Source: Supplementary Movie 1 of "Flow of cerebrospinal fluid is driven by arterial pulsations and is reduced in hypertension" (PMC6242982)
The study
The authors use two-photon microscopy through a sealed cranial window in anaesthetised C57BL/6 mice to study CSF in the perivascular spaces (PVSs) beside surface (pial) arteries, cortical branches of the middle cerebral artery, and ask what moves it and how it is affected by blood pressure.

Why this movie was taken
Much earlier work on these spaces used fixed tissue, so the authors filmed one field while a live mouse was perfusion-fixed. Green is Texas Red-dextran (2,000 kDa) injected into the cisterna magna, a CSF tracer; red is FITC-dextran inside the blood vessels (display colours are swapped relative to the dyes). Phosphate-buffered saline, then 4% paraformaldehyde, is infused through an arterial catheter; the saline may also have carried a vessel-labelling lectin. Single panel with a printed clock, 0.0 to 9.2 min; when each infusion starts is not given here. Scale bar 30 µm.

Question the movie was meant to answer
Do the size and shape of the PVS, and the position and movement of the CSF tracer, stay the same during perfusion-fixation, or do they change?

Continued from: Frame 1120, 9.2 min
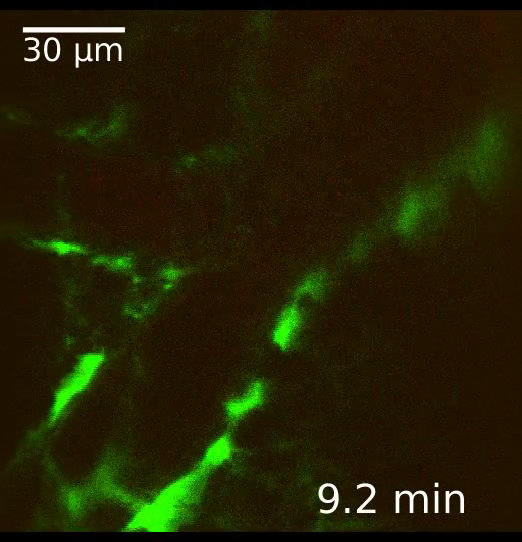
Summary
CSF occupies open perivascular spaces (PVSs) beside the pial artery, bounded by the vessel wall and surrounding tissue, so changes in either can displace it. At 0.0 min the artery is full of labelled plasma, the PVSs are broad, and trackable CSF particles drift forward, away from the trunk. Saline clears the plasma in surges by about 1.25 min without collapsing the trunk or the PVSs, but forward drift slows and reverses: near 1.0 min in the upper PVS and at 2.0 min in the outer one. Backflow then continues, speeding up after 4.1 min as the PVSs retract. From 4.95 to 5.2 min the artery narrows to about half its former tracer-free width and CSF fills the space it gives up. By 6.1 min, under PFA, the trunk re-expands, pushing particles downstream before they creep back. Later the upper PVS nearly empties (7.5 min), while tracer in the outer one brightens toward the fork. That space pinches apart by 8.6 min and ends as isolated pockets, probably because tissue swells or stiffens around it.

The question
They change. In this field perfusion-fixation preserves neither PVS size and shape nor tracer position: compare the wide, continuous spaces at 0.0 min with the emptied upper space at 7.5 min and the broken outer space at 9.2 min. Most of the collapse follows the PFA label (5.2 min); blood washout causes modest shrinkage. Tracer movement changes too: forward drift becomes backflow during saline, then reverses briefly with the artery's narrowing and re-expansion. Late redistribution lacks trackable particles, and tissue drift or a depth change may contribute. Cause and total volume loss remain unresolved, since this is one plane in one animal without pressure records.

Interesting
1. The two flanks reverse about a minute apart, and outer-PVS backflow rises from under 1 µm/s to probably 8-10 µm/s before the artery narrows. Losing pulsation may expose a pressure gradient that then grows. I am sure of the reversal, less of the fastest speeds and the cause. Faster particle tracking with arterial and intracranial pressure recording, with and without pulsatile perfusion, would test this.

2. The artery and PVS exchange space reversibly at 4.95-6.1 min, as living vessels and PVSs do when arteries dilate (PMC12927245). A pressure dip, smooth muscle contraction in early fixative, or an ischaemic spreading depolarization, which constricts arterioles and widens PVSs (PMC10390554), could each trigger it. Narrowing precedes the PFA label, but washout preceded the PBS label too, so order does not decide. Switching saline to saline at clamped pressure, with cortical field recording, would separate these.

3. The late PVS collapses mainly from its tissue side, leaving bright tracer pockets against the artery. In fixed sections such remnants might be mistaken for tracer transport within or along the wall. I am moderately confident of the pattern, but tilt could mimic it. Volumetric imaging during fixation, then histology of the same vessel, would test this.

